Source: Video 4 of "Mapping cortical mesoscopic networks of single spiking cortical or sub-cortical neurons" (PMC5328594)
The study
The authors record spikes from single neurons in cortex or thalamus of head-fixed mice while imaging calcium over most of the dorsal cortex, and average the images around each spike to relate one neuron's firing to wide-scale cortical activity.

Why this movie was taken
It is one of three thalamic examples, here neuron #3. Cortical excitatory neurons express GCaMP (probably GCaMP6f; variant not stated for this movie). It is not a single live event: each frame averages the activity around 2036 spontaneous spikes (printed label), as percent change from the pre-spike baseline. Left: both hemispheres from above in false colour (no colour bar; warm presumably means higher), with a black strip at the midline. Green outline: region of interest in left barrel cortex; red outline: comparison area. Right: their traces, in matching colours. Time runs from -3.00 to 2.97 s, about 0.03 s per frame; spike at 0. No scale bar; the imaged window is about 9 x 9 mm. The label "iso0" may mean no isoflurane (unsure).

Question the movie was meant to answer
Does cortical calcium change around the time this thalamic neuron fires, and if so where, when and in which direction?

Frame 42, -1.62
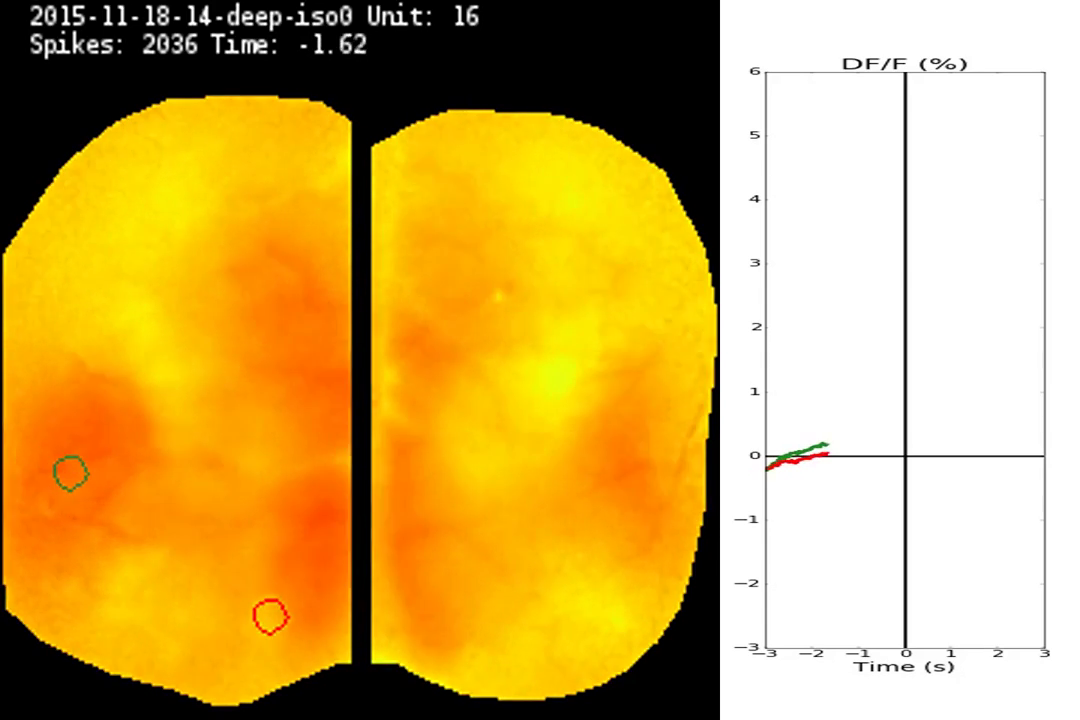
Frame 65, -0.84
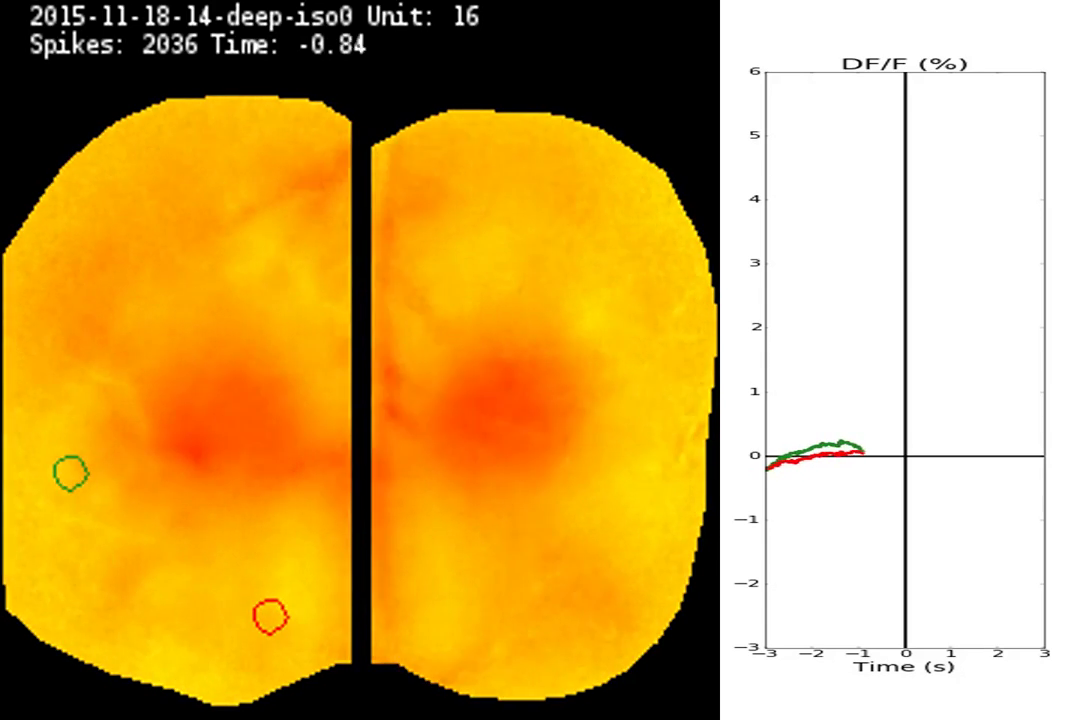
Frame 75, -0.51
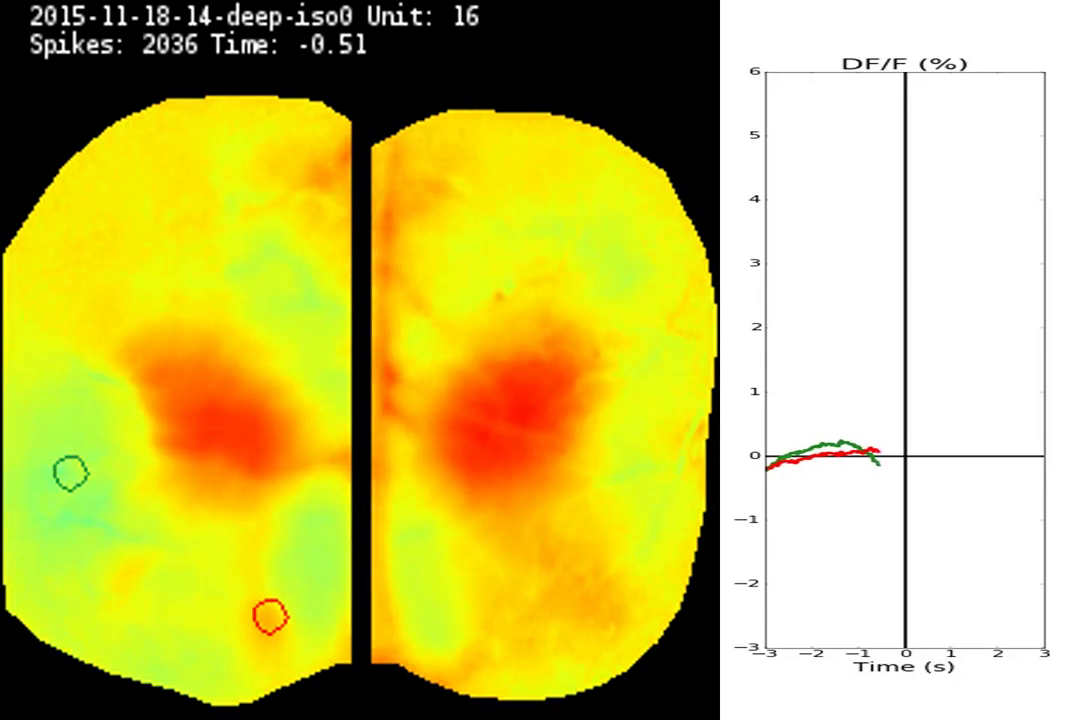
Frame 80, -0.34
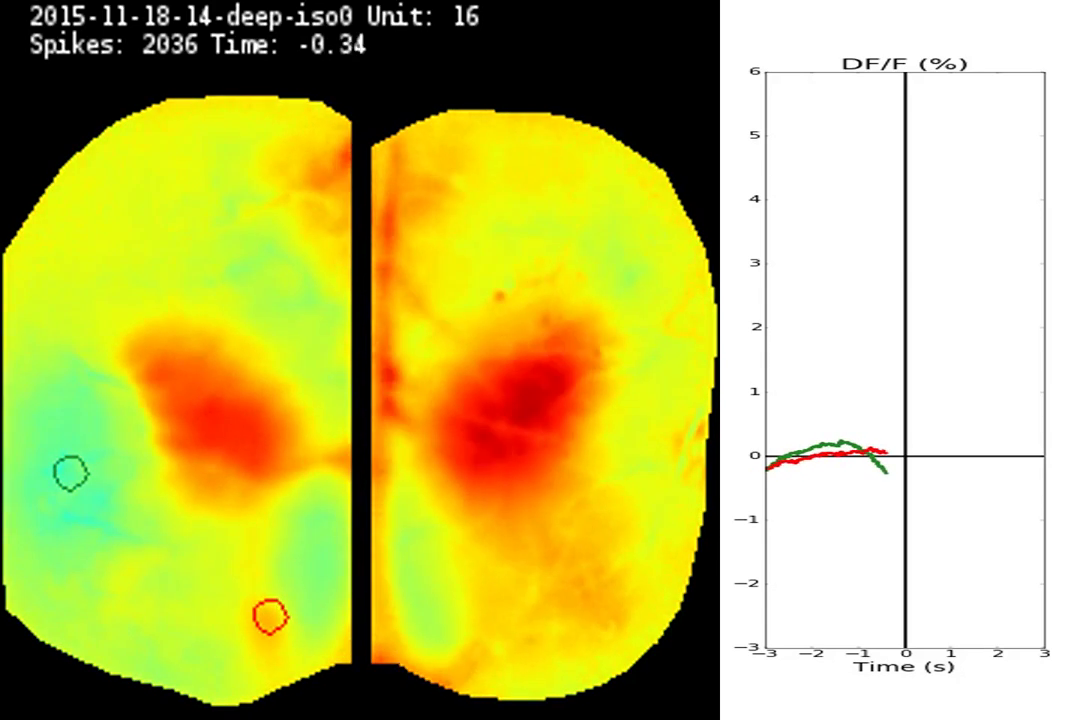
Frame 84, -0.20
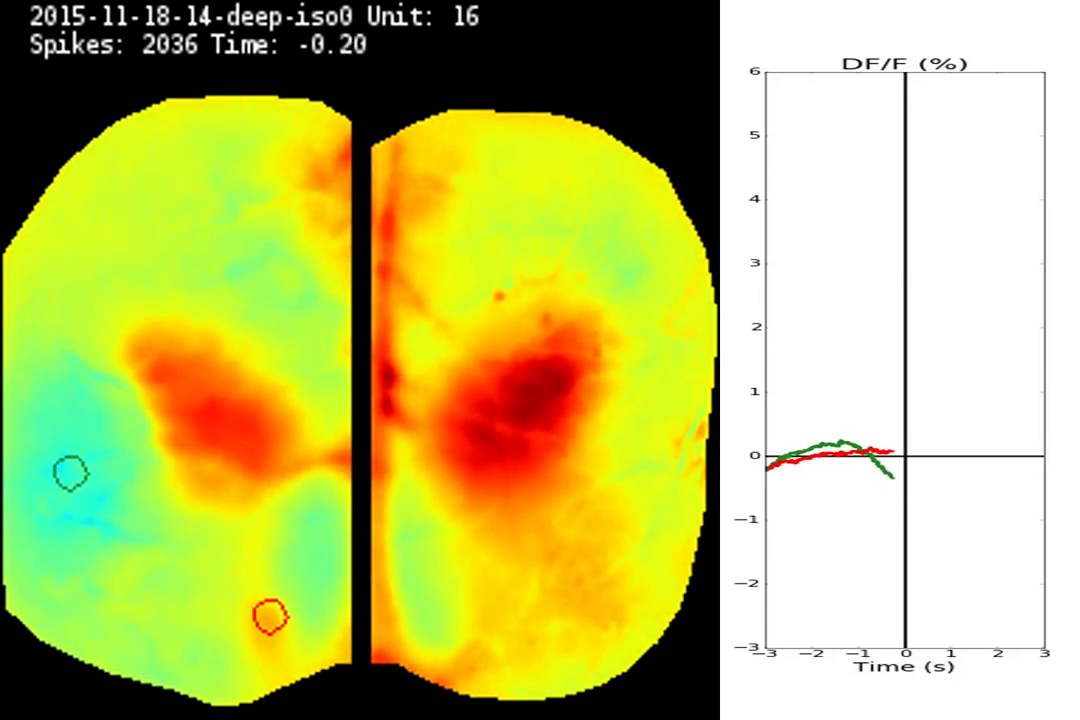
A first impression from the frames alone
Left limb cortex leads its right-hemisphere partner in three successive phases, and the lag seems to grow. Seen: the left limb patch recovers first from its early low (about -2.2 to -1.5 s, while the right keeps a low spot). It stops growing by about -0.65 s and is nearly gone by 0.34 s, while the right still strengthens to about -0.2 s and keeps a core at 0.34-0.51 s. The left trough is deepest near 1.1-1.2 s, while the right anterolateral low is still deepening near 2.2 s or later. Known: matching areas joined by callosal axons usually fluctuate nearly together. Inference: a side-specific input, possibly the network tied to this neuron, may shift left limb cortex earlier within a shared slow fluctuation. The right late low may instead be a separate event.

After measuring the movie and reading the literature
Left limb cortex runs ahead in one average
Around the spikes of one thalamic neuron (one movie of four), left limb cortex seems to run ahead of the right, and a slow drop in activity on the left side only, added to a cycle shared by both sides, describes this somewhat better than a shift in time, although its cause is untested.

What cannot be tested comes first. The movie is one average from one neuron; spikes cannot be resampled or shuffled, blood signal cannot be removed, and nothing here shows cause.

Seen: both limb areas rise slowly, peak just before the spike and fall, with the left ahead. In 3 of 3 mirror pairs the right lags by 0.24 to 0.78 s, and jittering the regions keeps the sign. The lead is uneven: 0.13-0.30 s on the rise, about 0.1 s at the peak, over a second at the trough. Two facts temper this: the early lead is under 0.1%, and the medial pair, scaled to its own range, falls nearly together. The other three movies show zero lag in 9 of 9 mirror pairs.

Inferred: a growing delay appears when an extra drop is added to one of two matching curves. The right limb curve plus a delayed left barrel signal predicts the left limb curve better than a shifted copy in 3 of 3 regions and in 6 of 6 held-out halves. Removing that part leaves 0.00-0.10 s of lag. I therefore read a shared bilateral cycle plus a left-sided depression. The first reader's side-specific input fits; the idea that limb cortex is shifted earlier fits less well.

Several measurements count against this. Random smooth curves do as well as the barrel signal in 10%, 7% and 2% of draws, so only the lateral region is clearly beyond chance. The left-right difference is deepest about 0.5 s later in limb than in barrel cortex, but its onset hardly moves, so travel is not established. Other left areas fit nearly as well, and some central and lateral lag survives subtraction of hemisphere means. I put the description at about 65%.

Whether it belongs to this neuron is open. The paper left out the fourth thalamic cell's burst average as small and noisy (identity inferred). Mice were imaged soon after isoflurane and sometimes moved their limbs, so a few slow episodes could dominate.

The source already plots the pattern in Fig. 6B, captions the left barrel depression and shows slow limb rise and fall in many subcortical neurons. Elsewhere, one-sided bursts lead by about 64 ms under anaesthesia. What is left is a lag measurement on a single average: real in the pixels, unproven as biology.

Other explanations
1. True phase lead of left limb cortex. For: left first in every phase; central and lateral lags survive hemisphere-mean subtraction. Against: lag not constant; worse held-out prediction 6 of 6. About 20%.

2. A few slow awake episodes (limb movement, arousal) dominate, so the asymmetry is chance. This competes on cause. For: limb twitches reported, imaging in the hour after isoflurane; the fourth thalamic cell's bursting average was very small and noisy and excluded; limb cortex starts already about 0.2-0.4% low. Against: averages said stable by 256 spikes, shown under anaesthesia; quiet-period averages unchanged, n = 31, this cell not identified. About 40%.

3. Haemodynamics. For: vessel-shaped dark lines on the left, a vessel spot on the right; no correction stated for this movie. Against: small effect in the paper's tests, and slow rise and fall survived correction in its subcortical example. About 15% as main cause.

4. Left-right gain or window difference. For: left barrel range exceeds right in Video 1 (0.98 vs 0.55). Against: lag there is 0; here the right limb peak is larger. About 5%.

5. Separate late right low. Not excluded, not needed: the shared trace covers it. About 15%.

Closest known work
Nearest: PMC5328594 (source, opened): plots this neuron's asymmetric sequence and describes unilateral thalamic maps and slow depression. Left as new: only the lag measurement and its additive description.
PMC7835516 (opened passages): rat isoflurane bursts start on either side, cross-hemisphere delay 64 +/- 52 ms; unilateral thalamic silencing shifts onset side. Same: thalamus-related lateralised timing. Differs: anaesthetised bursts, delays several times shorter, no single-unit trigger.
PMC10645427 (opened passages): spike-triggered maps in awake mice; a limb-linked midbrain cell fires with paw movement. Same method, supports rival 2; no left-right lag in passages read.
PMC11035633 (opened passages): interhemispheric coupling by state in mouse widefield calcium; not spike-triggered, no matching lag in passages read.

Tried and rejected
Constant left lead as a pure time shift: less good than the additive model in 3 of 3 regions and 6 of 6 held-out halves, not excluded. Steadily growing lag: rejected, smallest at the peak. Mirror placement error: does not remove the lead. Clipping, repeated frames: rejected. Fixed camera or window offset: argued against by Videos 1-3. 7.7 Hz ripple: too small. A clearly travelling left wave: weakened, since onset barely shifts. R2 as sole proof of the additive model: weakened by surrogates.

